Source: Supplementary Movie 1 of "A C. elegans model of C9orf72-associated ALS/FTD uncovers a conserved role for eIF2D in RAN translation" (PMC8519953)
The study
The authors make transgenic C. elegans carrying 75 GGGGCC repeats with flanking human C9orf72 intron sequence, a repeat expansion linked to ALS/FTD, and test how dipeptide repeat proteins are made from it and what the transgene does to neurons, movement and lifespan.

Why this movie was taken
It is one of three movies of freely moving adult (day 6) worms, meant for comparing crawling between genotypes. The genotypes compared are C9 ubi (repeats plus intron sequence, ubiquitous snb-1 promoter), ΔC9 ubi (same promoter, no repeats or intron sequence) and UAG ubi (repeats kept, upstream CUG codon changed to UAG). The supplement labels both Movie 1 and Movie 2 as C9 ubi; one is probably ΔC9 ubi with the Δ lost, possibly this one, so the genotype here is unsure. Single panel, transmitted-light view in a round field, with no fluorescent marker shown. No clock or scale bar is visible in the frames supplied; frame interval and scale are not given.

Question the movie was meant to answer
How does a day 6 adult of this genotype crawl when left to move freely, in speed, body bending and path?

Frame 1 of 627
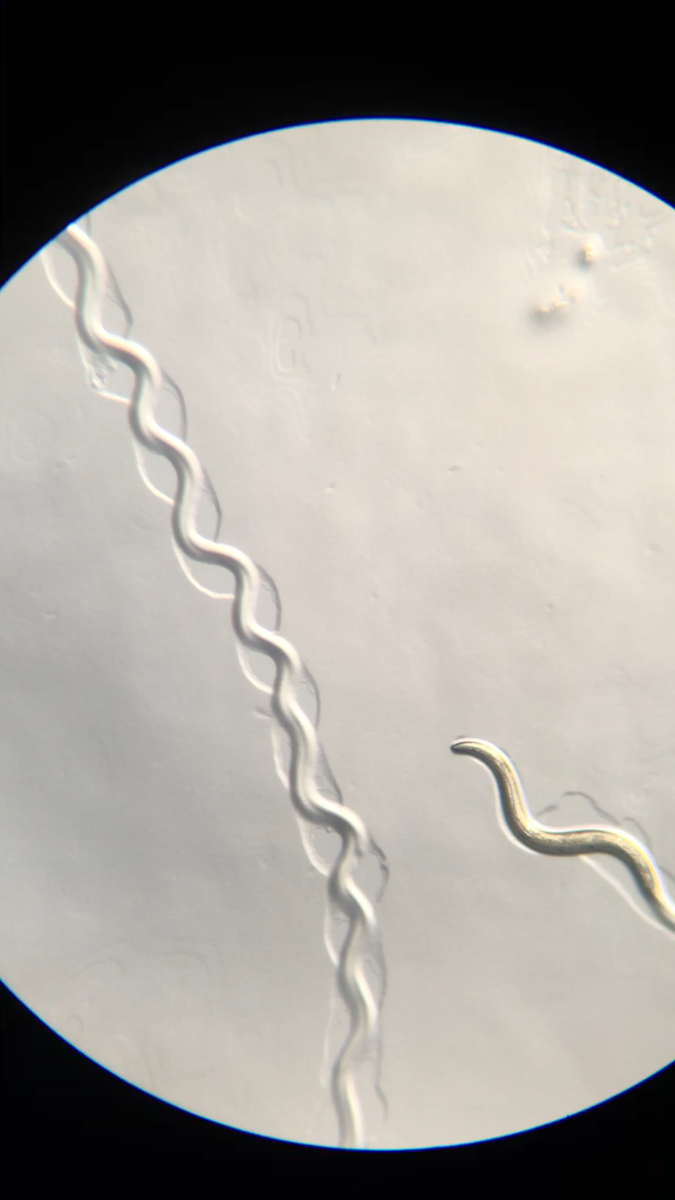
A day 6 adult *C. elegans* crawls by passing dorsoventral bends along a body held stiff by internal pressure. Known circuitry explains the wave: cholinergic motor neurons contract body-wall muscle on one side while GABAergic neurons relax the other, and stretch feedback helps each bend recruit the next segment. Command interneurons choose forward or reverse. On agar, surface tension presses the worm into a groove that resists sideways slip, so waves running tailward drive it forward.

The movie asks whether this system still works in a transgenic adult. Repeat-derived dipeptide proteins could impair neurons or muscle and make bends shallow, slow or poorly coordinated. The genotype is uncertain, so good crawling could mean a repeat-free control or a mildly affected repeat carrier.

Here nearly the whole worm is in view, its tail tapering at the edge of the frame, and its body holds smooth alternating bends without kinks or a slack segment, so both muscle sides are probably being driven in turn. The tapered leading end is probably the head; the agar ahead of it is ungrooved, which fits forward entry, though one frame cannot show direction or speed. Across the field, a long groove of repeated, fairly even waves records earlier sustained crawling, by this worm or another.

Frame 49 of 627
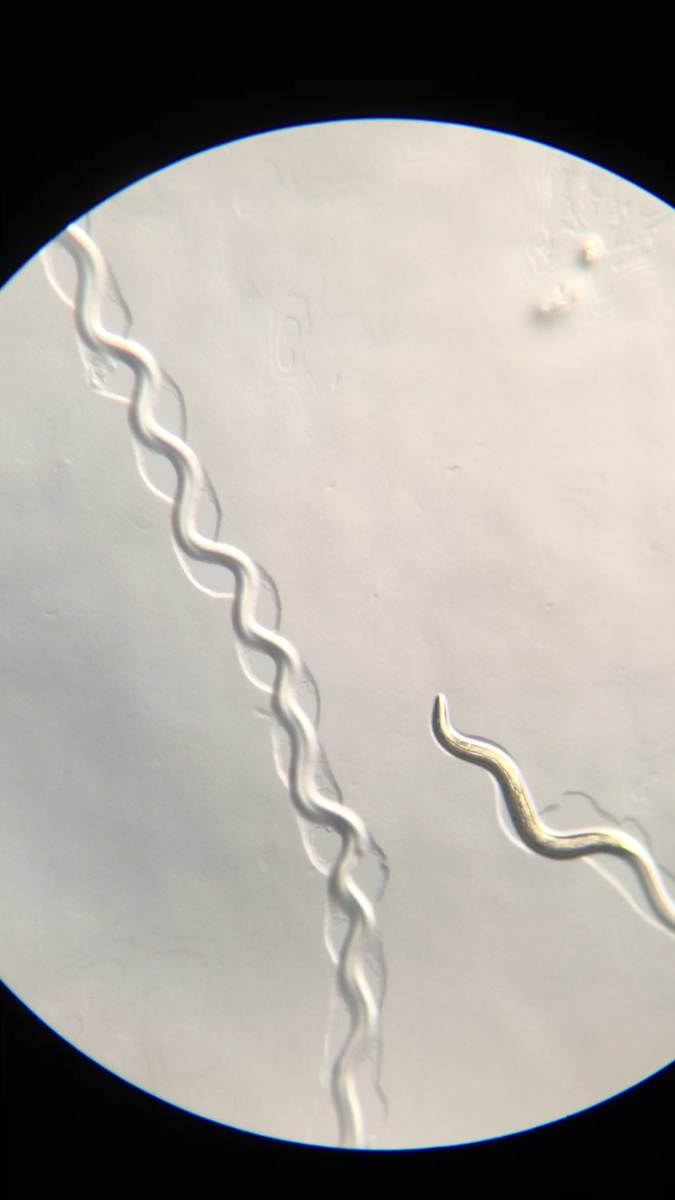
The worm is crawling forward and starting a new bend at its head, which supports the earlier reading of the leading end. The head begins curled to one side, straightens, then curls to the other as it advances onto unmarked agar, roughly half an undulation. Head and neck motor neurons have probably switched drive from one muscle side to the other, with stretch feedback helping to hand each bend to the segment behind.

The neck now lies where the head was, and the next bends stay nearly fixed on the agar while the body slides through them. This is the expected pattern of a tailward wave in the worm's own frame. The fit is not perfect: at one mid-body bend the body has drawn away from the groove's outer edge, suggesting a little sideways slip.

Progress is only a couple of body widths; without a frame interval, that cannot be called slow or normal.

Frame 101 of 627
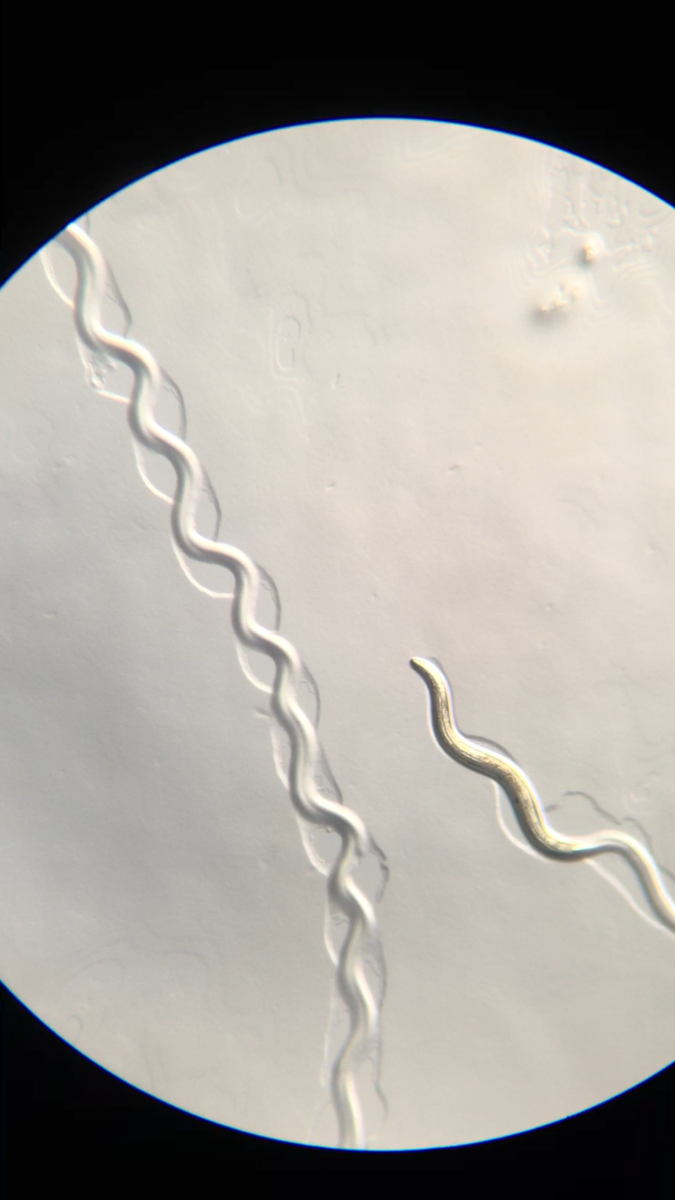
The worm keeps crawling forward, and its head has begun the opposite bend. Before letting go of the old bend the tip partly straightens and hooks again to the same side; it then straightens and curls to the other side as the neck moves along the curve it just made. The head oscillator is probably alternating dorsal and ventral drive, with the brief second hook a small nose movement that the neck does not follow. No pause or reversal appears, consistent with continued activity in the forward command circuit.

The tapered tail draws away from a pale wavy groove that stays fixed on the agar as empty track. The tail stays in that track, so bends are reaching the rear.

The head advances only about a sixth of a body length. Rims left outside two bends suggest that the body flattens slightly or slips sideways after the head passes, wasting some thrust. That alone does not identify a genotype.

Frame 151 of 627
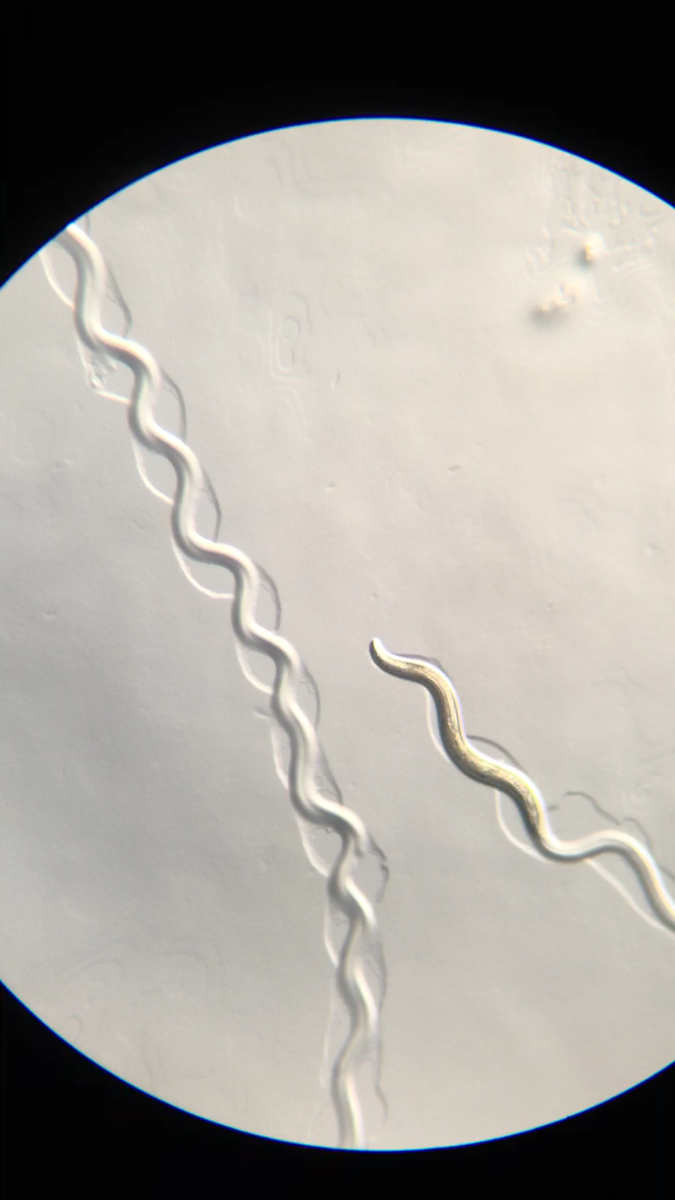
The worm completes one head bend and starts the opposite one while still crawling forward, so head-to-body handover is still working. The nose leans to one side, briefly eases, then hooks tightly, confined to the tip. By the time the head has straightened, that curvature is in the neck, staying near the same spot on the agar as the body slides into it. The tip then curls to the other side, probably as head motor neurons move excitation to the opposite muscles and stretch feedback or a descending signal recruits the neck. The easing before the tight hook repeats the small tip movement of the last half-swing, and again the neck does not follow it.

The head gains about a sixth of a body length, similar to the last interval, and the tail keeps leaving empty groove behind.

The gap outside the neck bend widens after the head passes, supporting some flattening or sideways slip. Similar scalloped rims line the long older track, so this may be routine on this surface, making it weak evidence of a repeat-related defect.

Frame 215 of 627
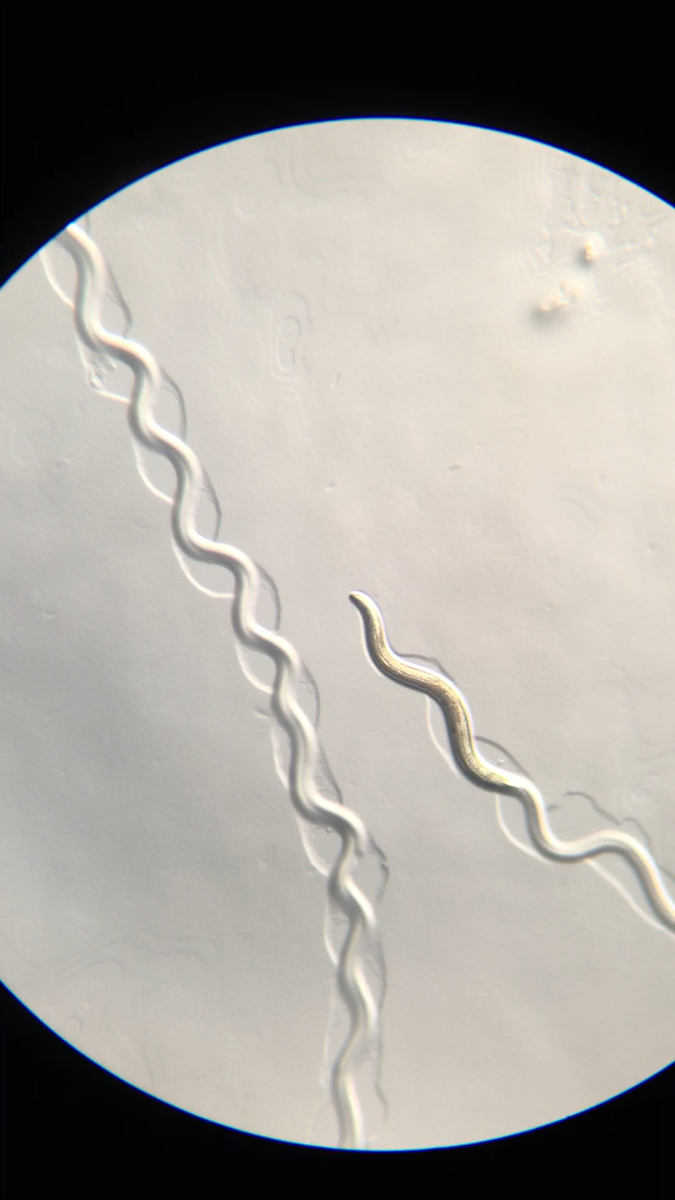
The worm keeps its forward rhythm through another half-swing of the head, in the opposite sense to the last, and again passes the bend into the neck. The tip first straightens, then leans to one side, where head motor neurons are probably driving that side's muscle. As the worm advances, this curvature deepens in the neck while the tip reverses and ends hooked the other way.

The reversal is not perfectly smooth. Midway, the tip briefly swings back before leaning over again, while the neck barely responds. This is probably a small exploratory head movement: *C. elegans* can move its nose partly independently of the body wave.

The head gains about a sixth of a body length over a slightly longer interval, so pace is similar or a little slower. The tail still follows the groove, and the rim outside the neck bend separates further from the body. Together these favour intact coordination with some slip, and still cannot identify the genotype.

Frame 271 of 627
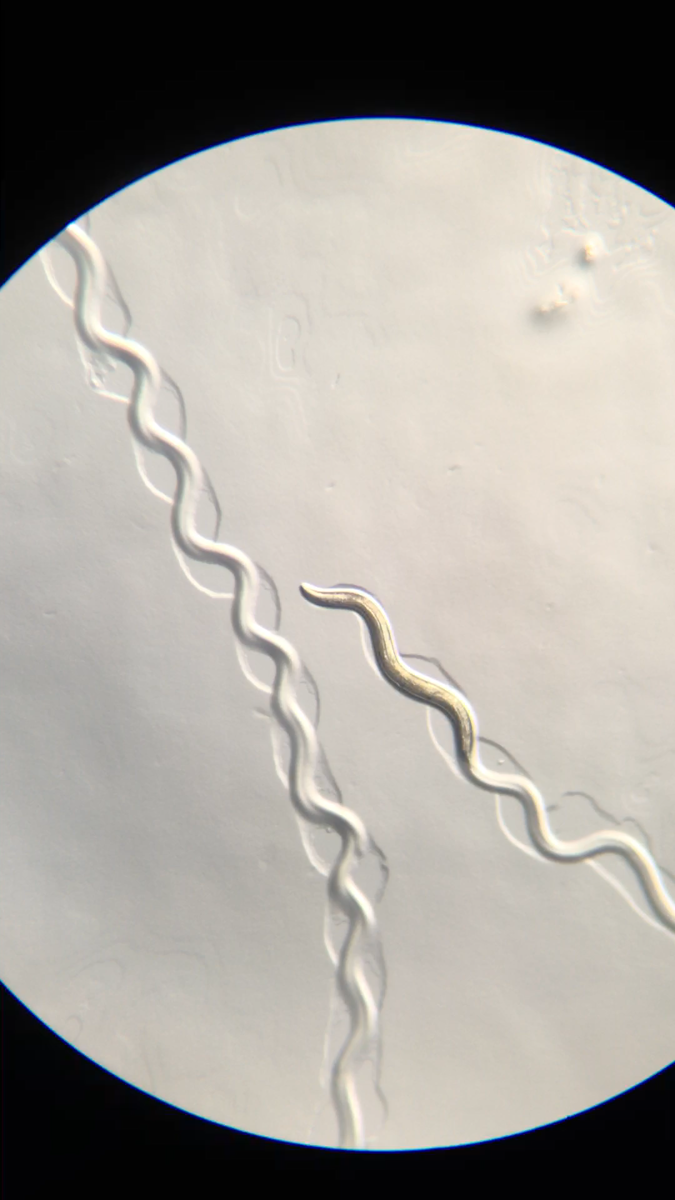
The worm carries the head bend begun last time into its neck and starts the opposite one, so the forward wave still travels tailward. Before that, the tip partly unbends, then hooks again more strongly. Only after this second hook does the curvature settle into the neck, as a deep, nearly right-angled bend, while the nose straightens and begins to curl the other way.

A brief unbending and second hook has now accompanied each of the last several half-swings. It is probably nose exploration layered on the slower body rhythm, although unsteady head motor drive is also possible. The body wave behind it does not falter, and the tail slides forward along its groove. The mid-body bends, however, do not hold their places: they drift rearward on the agar while the worm moves ahead, so part of each stroke is lost to slip.

The head and tail each advance about a sixth to a fifth of a body length, so pace has not clearly changed. A pale rim is now opening outside the next bend behind the head, so the slip or flattening recurs bend after bend on both sides, which argues against a fault in one muscle side.

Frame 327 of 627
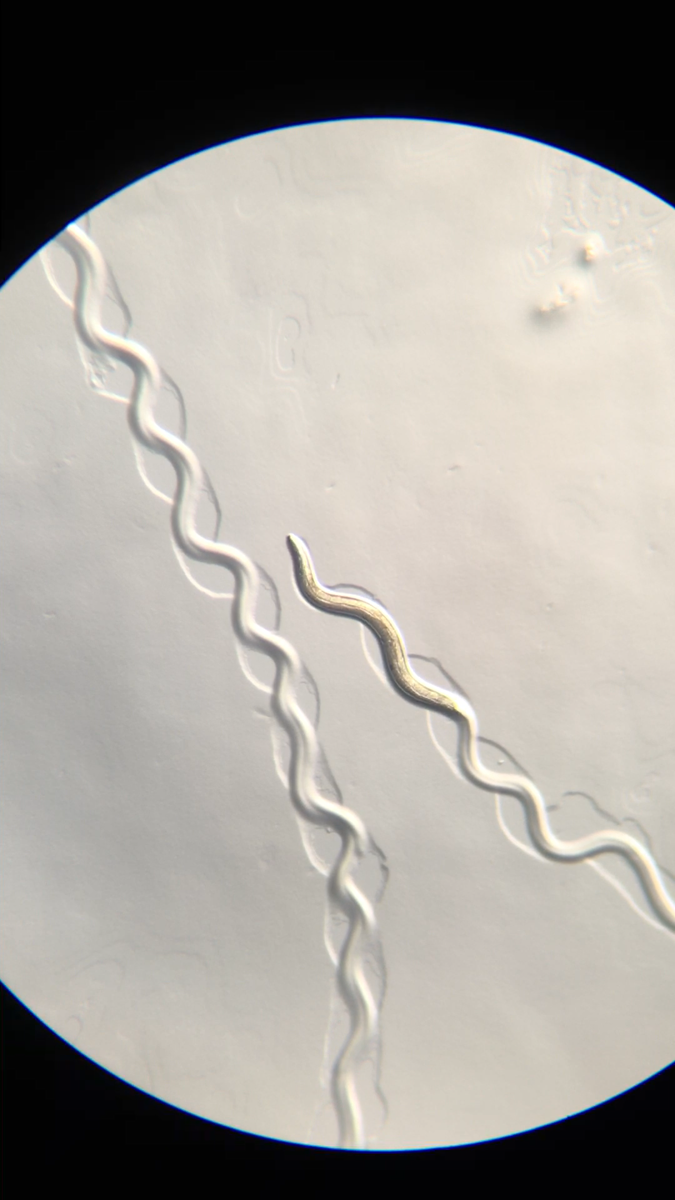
The worm completes another half-swing of the head, and the forward wave keeps handing each bend tailward. The nose hooks to the side opposite the last deep neck bend, at first only at the tip. As the worm advances, that curvature is left in the neck while the head straightens and the tip leans back the other way, probably as head motor drive switches muscle sides. Just before this, the tip leans over, briefly returns upright and leans again. This is a smaller version of the earlier hesitations, and the neck does not follow it, so nose exploration over a steady body rhythm still fits best.

Head and tail each gain about a fifth of a body length, as fast as before or slightly faster, with no pause or reversal. The tail still slides out along the groove. A new rim separates outside the bend the head has just left, so the slip or flattening recurs without stopping progress. Coordination looks intact, which does not settle the genotype.

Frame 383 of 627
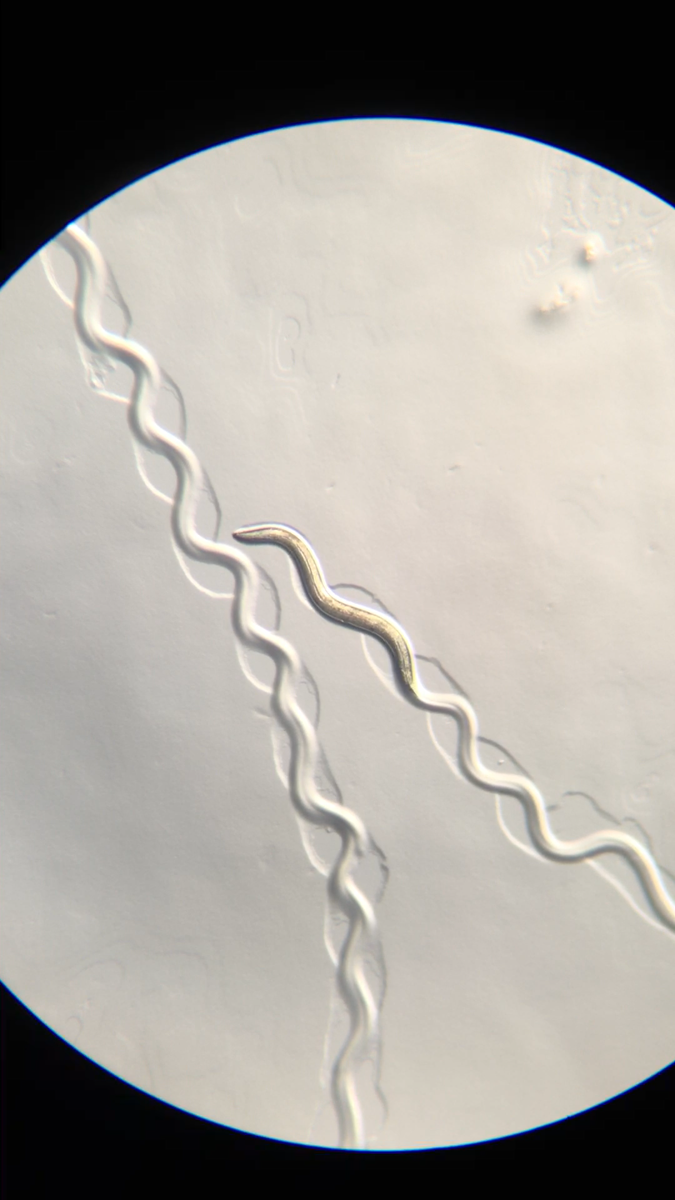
The worm drives its head through one deep half-swing and passes the bend into the neck, so forward crawling continues at an unbroken rhythm. The lean begun last time sharpens into a hook at the tip, eases briefly as the tip straightens, then hooks again before the head extends beyond it. This leaves a nearly right-angled bend in the neck, probably as head motor drive on that muscle side peaks and begins to ease. The easing and second hook repeat the pattern of earlier half-swings. In other work, SMD motor neurons drive fast head-casts that begin only at restricted phases of the slower body undulation (PMC7014571); a recurrent tip movement during each swing would fit such nesting, though these are small and could be finer nose foraging.

Head and tail each gain about a fifth of a body length, matching the last interval, and the tail still follows the groove. A pale rim opens outside the previous neck bend, so the slip or flattening recurs.

The nose now reaches the margin of the older track. Touch neurons in the nose could sense its ridge, but the worm has neither recoiled nor reversed, and one deep bend does not yet show a turn.

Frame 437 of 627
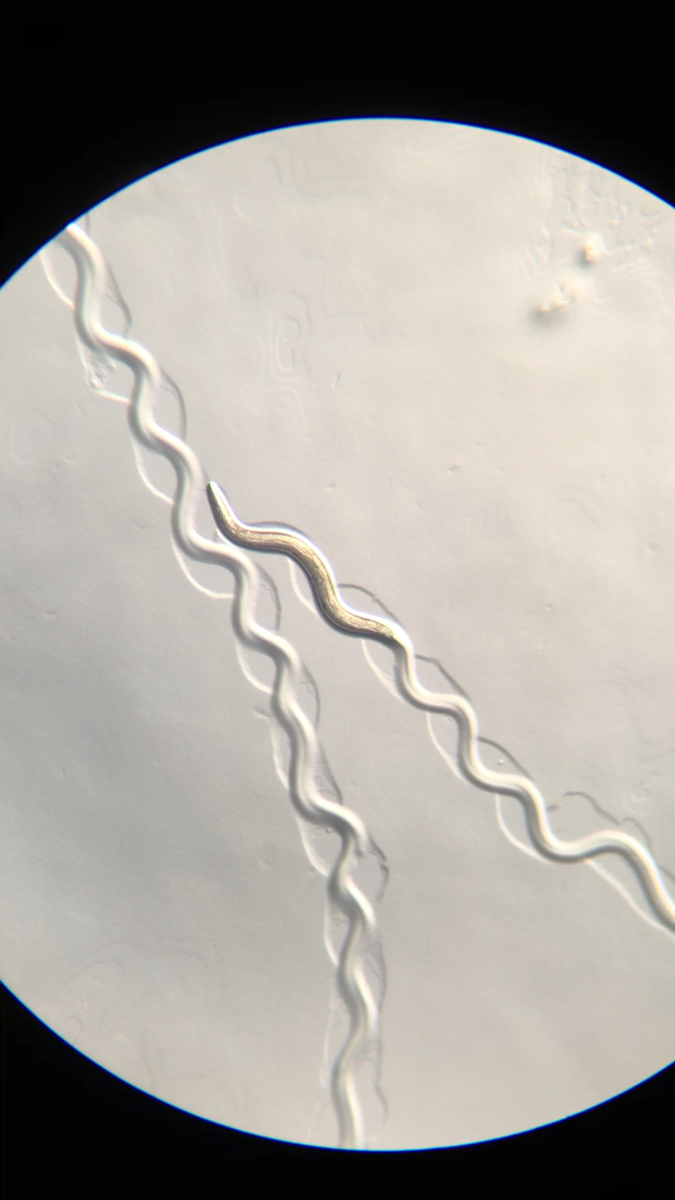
The worm makes its next half-swing on schedule, turning its nose away from the older groove instead of recoiling from it. The tip flexes to the side opposite the last bend, partly unbends, briefly hooks again and then extends, leaving that curvature in the neck. Head motor drive has probably switched muscle sides once more. The brief unbending comes again, and again only the tip takes part, so it behaves like a regular small movement added to each swing and not like a stumble of the body wave.

The nose has crossed the faint outer rim of the older track and now lies beside its main groove, pointing roughly along it. Touch neurons in the nose may have helped steer it, but the ordinary alternation of bends was due in this direction anyway, so contact need not be the cause. No reversal follows.

Head and tail again gain about a fifth of a body length, with the tail still sliding along its groove. Forward drive and head-to-tail coordination therefore persist through this encounter.

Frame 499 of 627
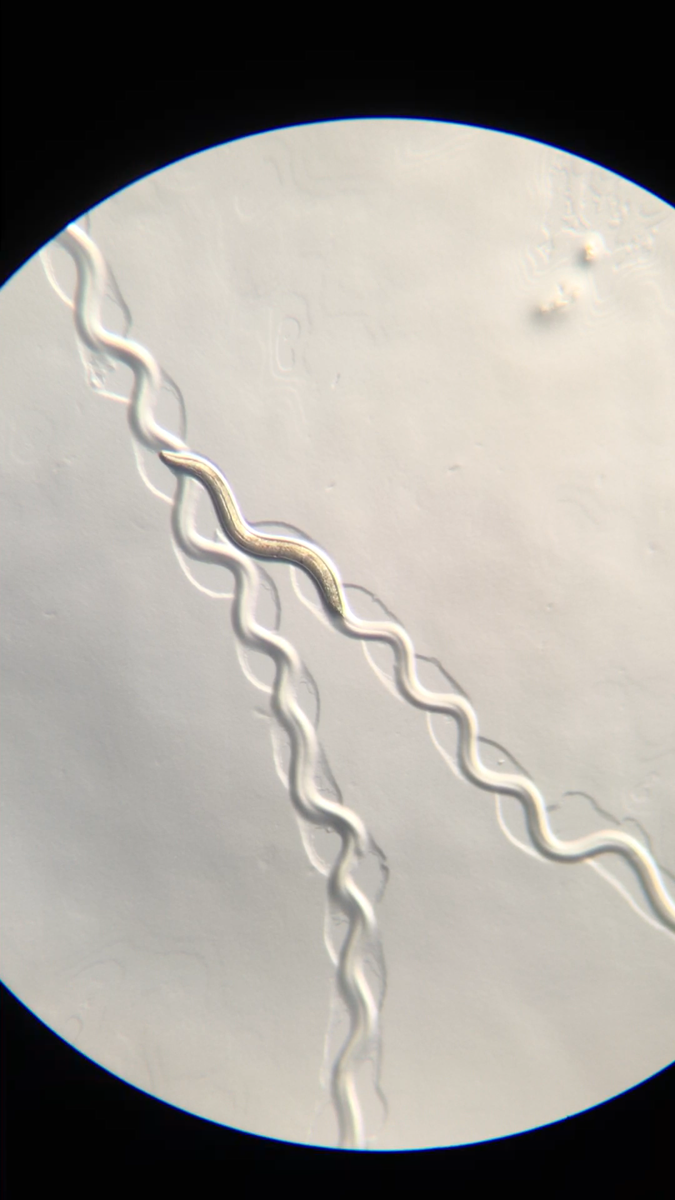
The worm pushes its head across the main groove of the older track without pausing or reversing, so forward drive continues through this encounter too. The tip first leans toward the groove and hooks into it, straightens, then hooks more sharply the same way before extending. The curvature from this half-swing is now in the neck, as expected if head motor neurons switched drive to the opposite muscle side and the bend was handed back. The straightening between hooks repeats the earlier hesitations; nose exploration still fits, though the ridge could also have deflected the tip or stimulated touch neurons.

The nose now points across the groove, so the worm has not yet begun following it.

Head and tail gain between a fifth and a quarter of a body length over slightly more frames, so the encounter has not slowed the worm. The tail still slides along its own groove, so bends still reach the rear. This remains coordinated crawling, compatible with either possible genotype.

